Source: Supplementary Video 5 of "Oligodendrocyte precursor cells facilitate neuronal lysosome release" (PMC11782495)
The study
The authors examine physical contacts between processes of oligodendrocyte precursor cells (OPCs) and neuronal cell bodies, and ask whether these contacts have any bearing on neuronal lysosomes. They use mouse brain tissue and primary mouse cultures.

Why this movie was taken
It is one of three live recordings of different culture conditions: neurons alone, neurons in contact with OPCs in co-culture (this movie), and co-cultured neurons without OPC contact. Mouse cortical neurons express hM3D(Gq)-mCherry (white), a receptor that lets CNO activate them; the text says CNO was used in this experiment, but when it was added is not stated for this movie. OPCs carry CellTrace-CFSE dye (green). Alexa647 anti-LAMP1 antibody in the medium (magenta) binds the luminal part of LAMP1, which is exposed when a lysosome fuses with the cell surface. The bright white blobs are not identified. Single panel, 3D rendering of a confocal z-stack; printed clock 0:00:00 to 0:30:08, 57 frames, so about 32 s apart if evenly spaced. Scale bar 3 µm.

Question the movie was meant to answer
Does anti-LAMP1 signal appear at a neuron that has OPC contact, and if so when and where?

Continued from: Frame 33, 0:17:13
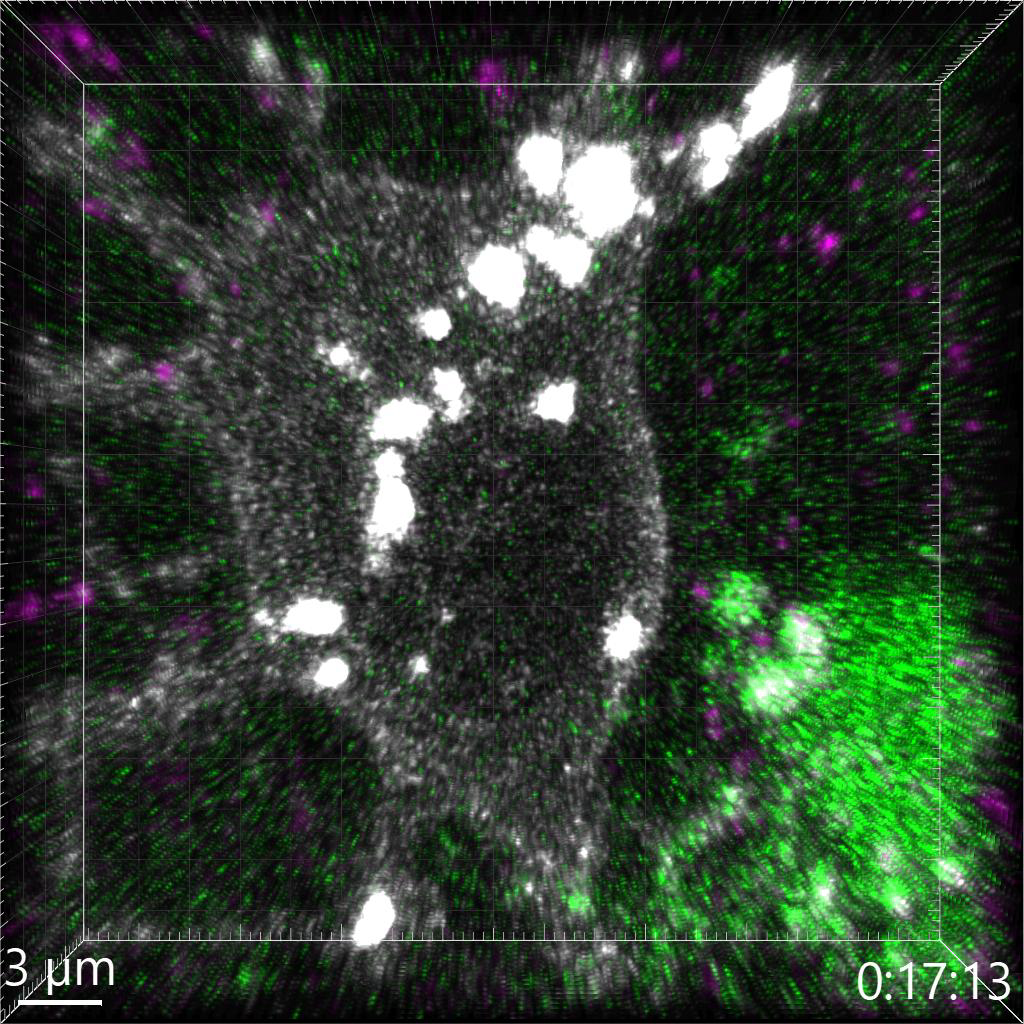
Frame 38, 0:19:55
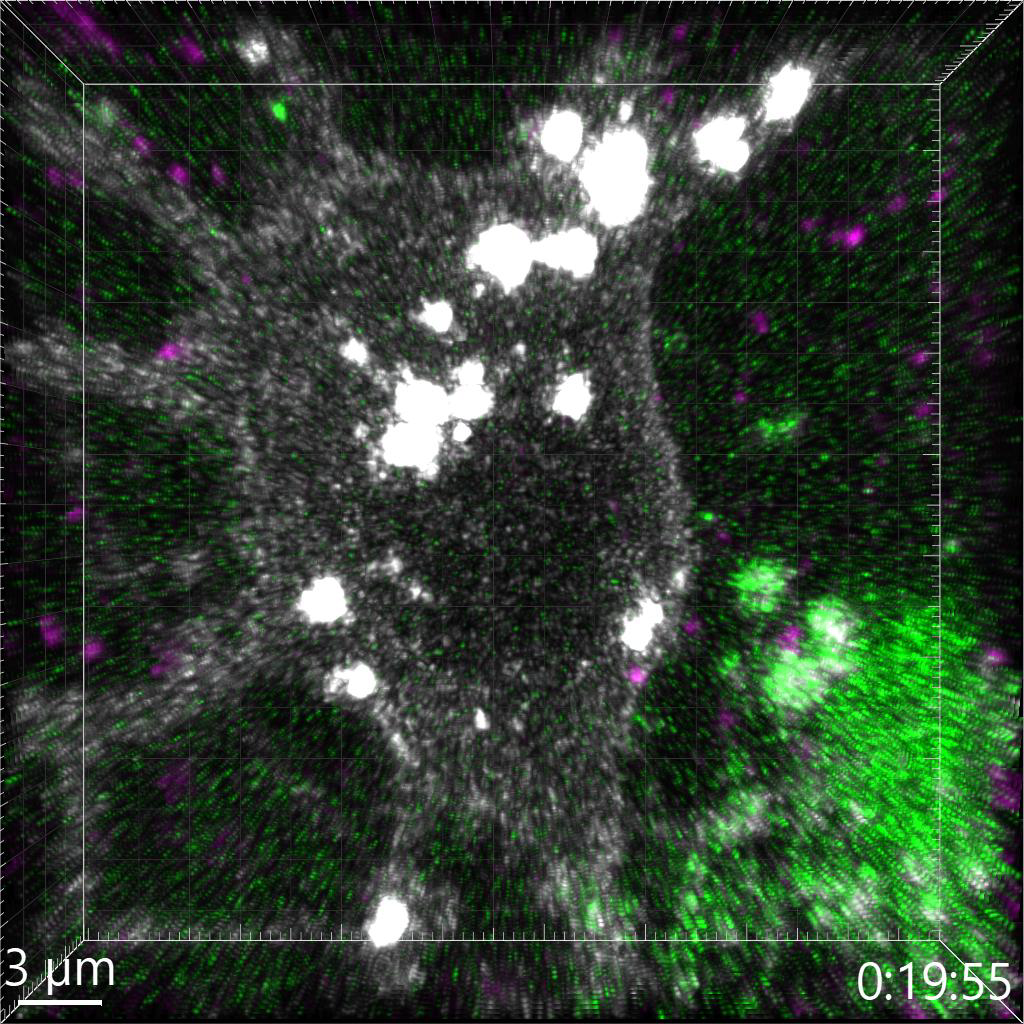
The neuron again carries anti-LAMP1 signal beside the OPC-facing mCherry body, making this a recurrent site of signal though still not a proven fusion site. A punctum returns just below that body by 0:18:18, stays through 0:19:55 and ends bright on the membrane, with another just outside. Newly exposed LAMP1 could do this, but so could the earlier punctum moving back into depth, so its loss at 0:17:13 need not mean uptake or detachment. The body stays bright and elongates along the membrane, without visible emptying.

The upper flank offers a second candidate: a small body probably travels about 3 µm down the edge by 0:18:50, then dims and spreads at 0:19:22 with a faint anti-LAMP1 speck about 1 µm away. Both are gone next frame, so partial fusion or departure from view are equally possible.

Deeper in the soma, the perinuclear chain compacts, mainly after 0:18:50, and two large upper bodies stay touching, consistent with endolysosomal clustering or docking.

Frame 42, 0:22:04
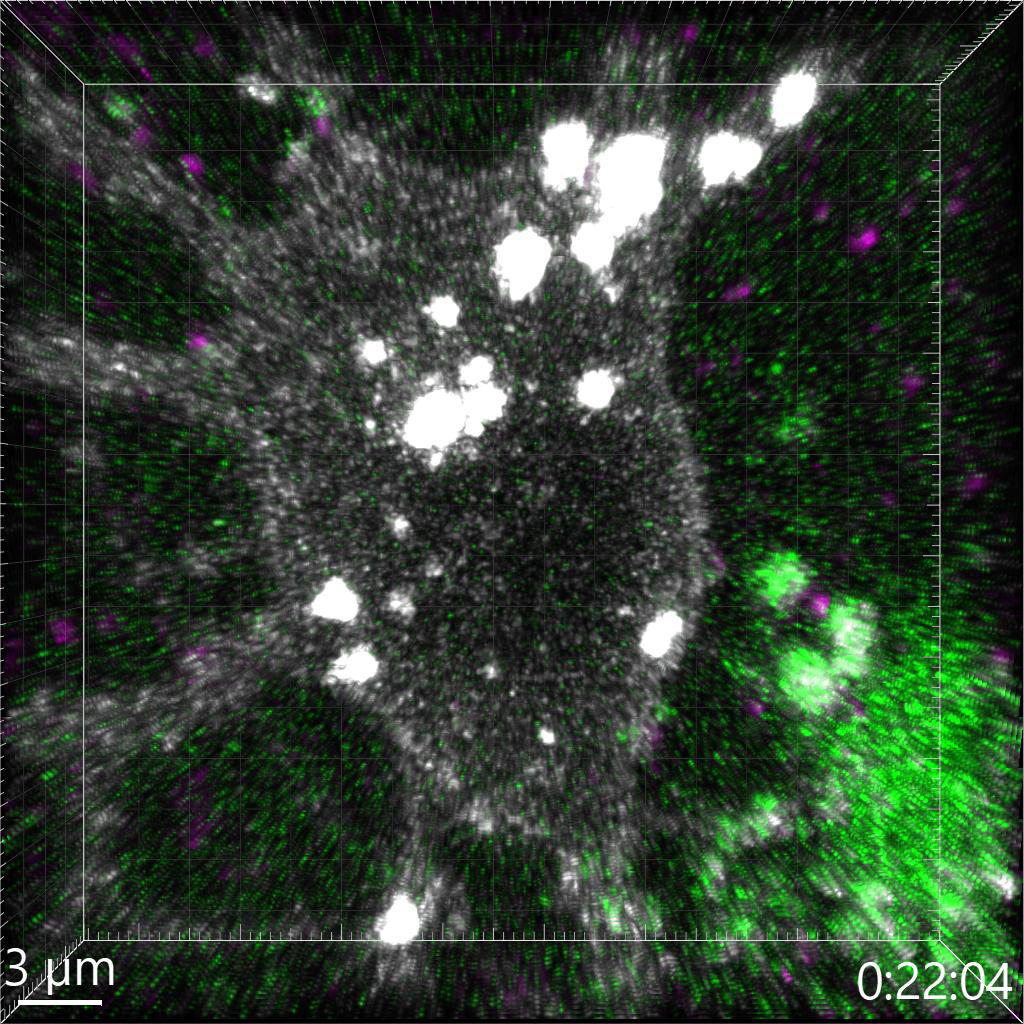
The neuron does not retain the anti-LAMP1 punctum beside its OPC-facing body, so this approach also ends without evidence of fusion. Measured against the neuron, because both cells shift together, the punctum moves about 1 µm off the membrane by 0:20:27, stays near there at 0:20:59, and is gone from that position at 0:21:31. Only a weak signal remains, nearly 2 µm nearer the base. A loosely attached particle fits this better than LAMP1 inserted in the membrane, weakening my recurrent-site idea. The mCherry body briefly separates into two lobes, then compacts and stays bright.

The OPC keeps its own anti-LAMP1 punctum among its CFSE-rich lobes throughout. Antibody uptake or surface LAMP1 on the OPC could explain it, as could depth overlap.

Deeper in the neuron, the two touching upper bodies separate by 0:20:59, and one meets the larger cluster by 0:21:31, so their contact was probably transient docking. The perinuclear group compacts further, probably by clustering.

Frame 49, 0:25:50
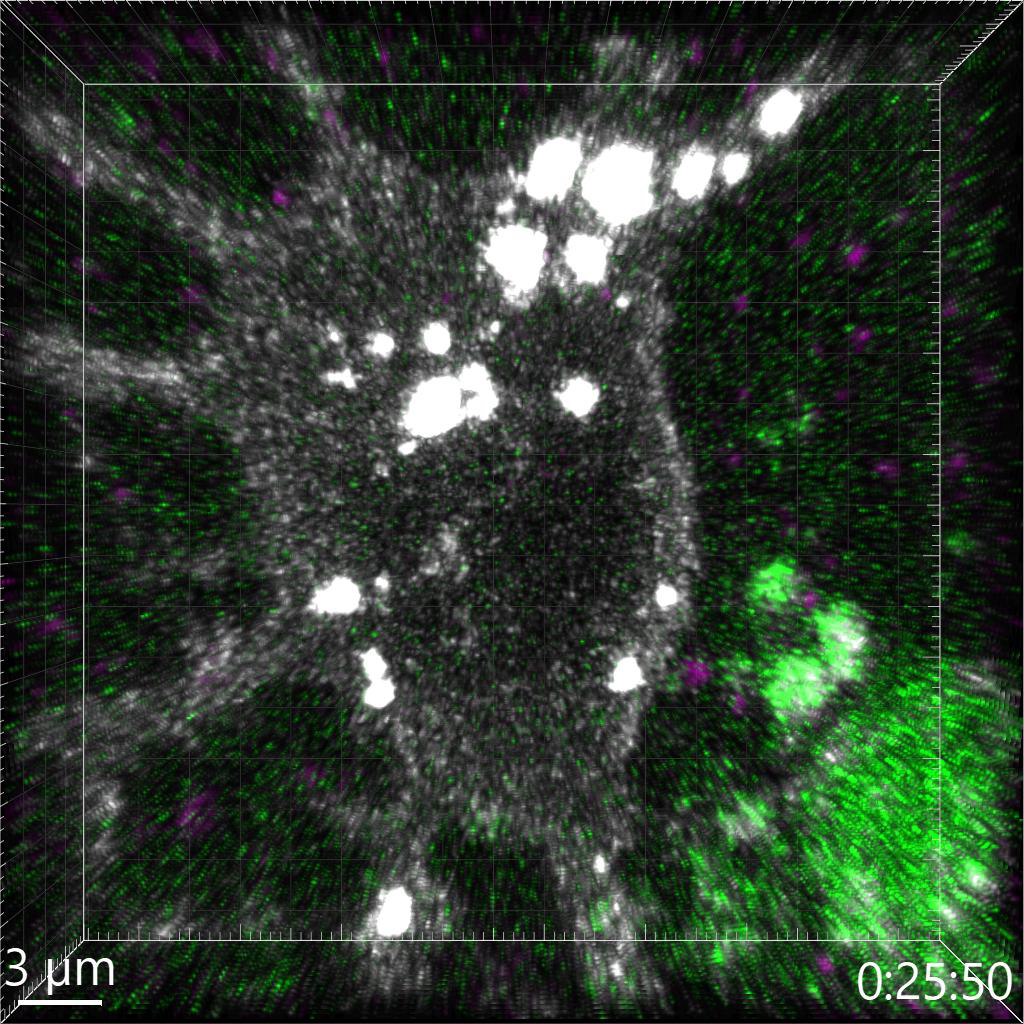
The neuron's OPC-facing body divides into two, and a broader anti-LAMP1 signal settles in the gap opposite the lower one, keeping signal at the interface without showing its source. The two mCherry bodies are distinct by 0:22:36 and drift from about 2 to 3 µm apart, both bright. Fission, or separation of docked organelles, fits better than emptying.

An anti-LAMP1 punctum appears at the edge by 0:23:08 and lies beside the lower body at 0:23:41. It may be the weak signal last seen nearer the base, returning. By 0:24:45 it is broader and about 1 µm outside the membrane, remaining there through 0:25:50. Clustered antibody-bound LAMP1, released vesicles, an antibody aggregate or material held on an unresolved OPC process could all look like this; its position off the membrane argues against a simple fusion site.

In the upper process another body resolves into two by 0:23:08, and clustered bodies below it separate, while the perinuclear group stays together, consistent with continuing endolysosomal docking and undocking.

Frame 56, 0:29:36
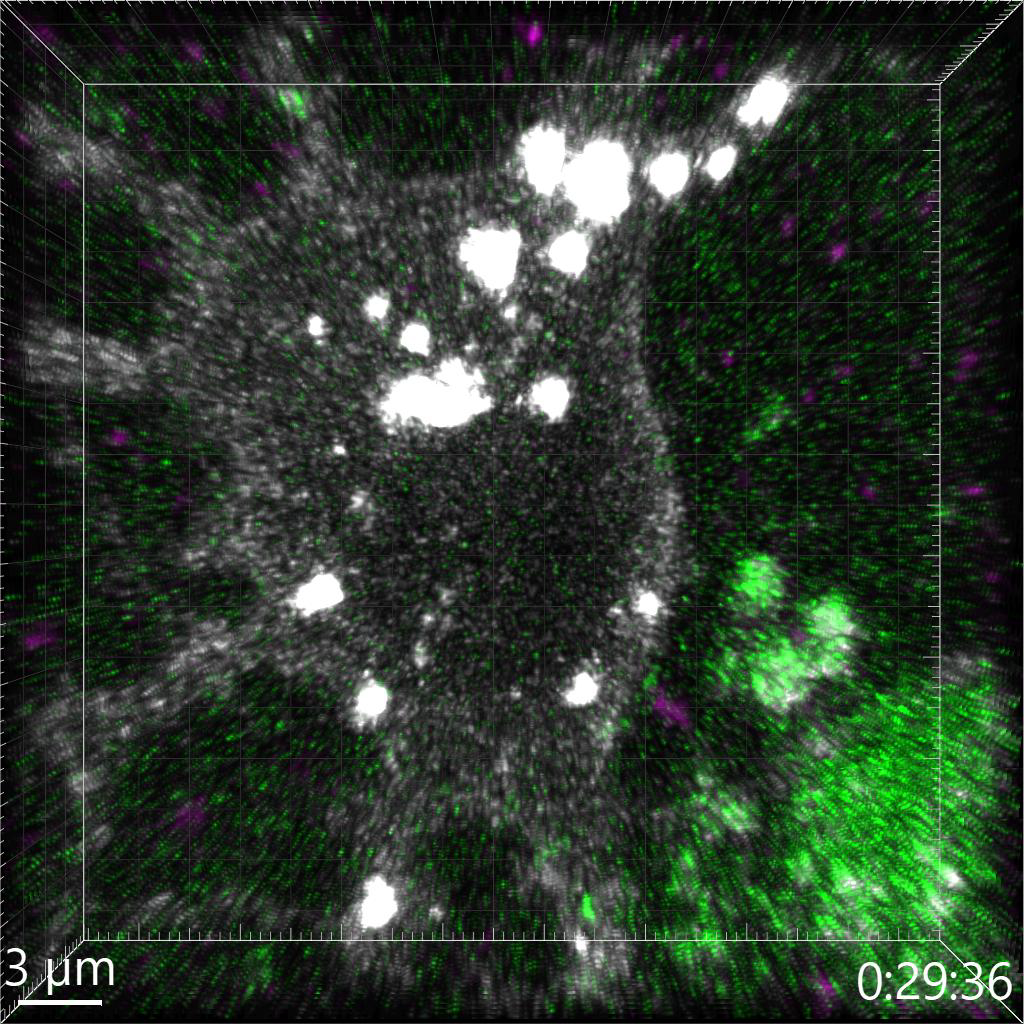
The neuron keeps an anti-LAMP1 signal beside its OPC-facing flank to nearly the end of the recording, but the signal still moves independently of the mCherry bodies. Its distance from the lower body narrows to about 1.5 µm at 0:26:54, close to the membrane, then widens to roughly 3 µm as the signal slides toward the neuron's base and ends elongated in the gap. Antibody-bound LAMP1 on loosely held membrane fits, whether released by the neuron or carried by the OPC; a stuck aggregate would too. Faint CFSE along the nearby edge at 0:29:36 could be a thin OPC process, but one noisy frame cannot establish contact.

Both flank bodies stay bright while their spacing increases to almost 4 µm, so neither visibly empties.

Deeper in the soma, the notched perinuclear group closes up by 0:26:54 and later broadens; small bodies near it at 0:29:04 are no longer separate at 0:29:36, probably having joined it. Near the opposite base, a two-lobed body becomes single by 0:26:22, through fusion or overlap.

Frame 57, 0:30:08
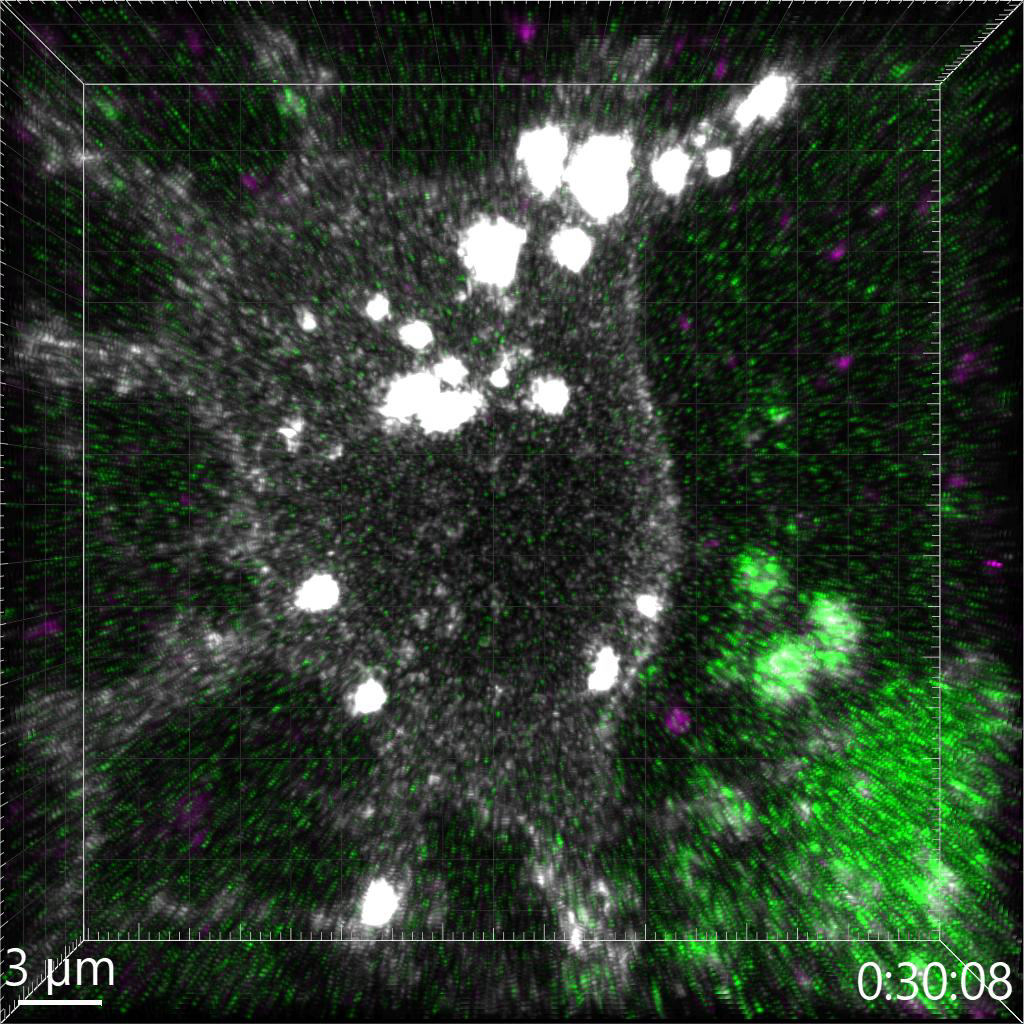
The neuron's anti-LAMP1 signal ends the recording still in the gap facing the OPC, not spread along the membrane. Since 0:29:36 it shifts about half a micrometre farther toward the neuron's base and rounds up, which suits a mobile particle or membrane fragment better than LAMP1 held at a fusion site. The lower mCherry body slides about 1 µm up the flank toward its stationary neighbour and stretches along the membrane, still bright, so transport continues without visible emptying. The faint CFSE at this edge does not develop into a resolved process.

A small body is distinct again at the perinuclear group's upper side, and another lies between that group and its neighbour; the joining I proposed at 0:29:36 was therefore more likely reversible docking or overlap.

Over 30 minutes, anti-LAMP1 puncta recur at the OPC-facing side, but none is traced to a release event, and they fade along with puncta away from the neuron. Exocytosis remains possible, but bleaching would hide late events, and attributing any to contact needs the companion conditions.

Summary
The neuron moves mCherry-rich bodies, probably endolysosomes, through its soma and along its membrane, while external antibody reports exposed luminal LAMP1. At 0:00:00 it has one small body at the OPC-facing flank; by 0:07:32 several form a row there. They loosen into pieces at 0:14:32, are compact at 0:22:04, and are two separate bodies by 0:22:36, still bright at 0:30:08. This suits motor transport with reversible docking or fission, without visible emptying.

Anti-LAMP1 puncta repeatedly approach this membrane. The longest-lived stays on the upper flank from 0:02:09 to 0:13:27, wandering about 2 µm, brightening until about 0:08 and then dimming. Others form a pair at 0:14:32, lie beside the flank body at 0:15:36–0:16:41 and 0:18:18–0:19:55, and occupy the gap from 0:23:08. Most move and vanish like mobile membrane fragments or particles; the upper-flank one could be diffusing surface LAMP1. Puncta well away from the neuron are as bright, and one stays nearly in place throughout. Anti-LAMP1 fades across the whole field, strongly after about 0:14, probably through bleaching. Meanwhile the OPC's dense shoulder draws back from the neuron after 0:03:14. Whether CNO raised calcium or drove any of this cannot be seen.

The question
Partly. Anti-LAMP1 signal appears at the neuron's OPC-facing edge from 0:00:32, on the upper flank for over eleven minutes, beside the flank body and just outside the lower flank. It does not build steadily, and it fades in step with puncta off the neuron, so neither its presence nor its loss is specific to contact. No OPC process is resolved touching the soma, and no punctum is traced to a fusing lysosome; the closest case, at 0:08:37–0:09:09, involves a punctum probably already nearby and no loss of mCherry area. In neurons, activity can drive lysosomes to fuse with the plasma membrane (PMC5222721), so exocytosis is plausible here. The companion recordings do not settle it: the co-cultured neuron without OPC contact gains puncta on its processes from about 0:09, some staying in place to the end, while the neuron alone shows almost none until about 0:17. Each is one cell, and antibody timing and display scaling may differ. Many cells with matched antibody exposure are needed.

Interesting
1. The OPC withdraws its dense CFSE shoulder from the neuron: the gap is about 1.5 µm until 0:03:14, roughly 4 to 5 µm by 0:05:23 and about 6 µm or more by 0:08:05. The far side stays equally bright over this time and three lobes remain within about 2 µm of the neuron, so uneven bleaching alone does not explain it. The cell may be retracting, flattening or moving in depth. I am confident of the change, not the cause; a membrane marker and a depth-resolved volume series would test this.

2. The OPC's lobes also carry signal in the mCherry channel from 0:00:00. The OPC might have taken up neuronal material, but bleed-through, autofluorescence or depth overlap are alternatives. Confidence in transfer is low. OPC-only controls and an OPC lysosome marker would help.

3. The neuron has fewer separate bodies at its flank opposite the OPC, four main ones at 0:00:00 and two at 0:30:08. Lysosome fusion or redistribution could explain this; confidence is moderate for the change, low for fusion. Photoconvertible LAMP1 and content-mixing assays could distinguish them.

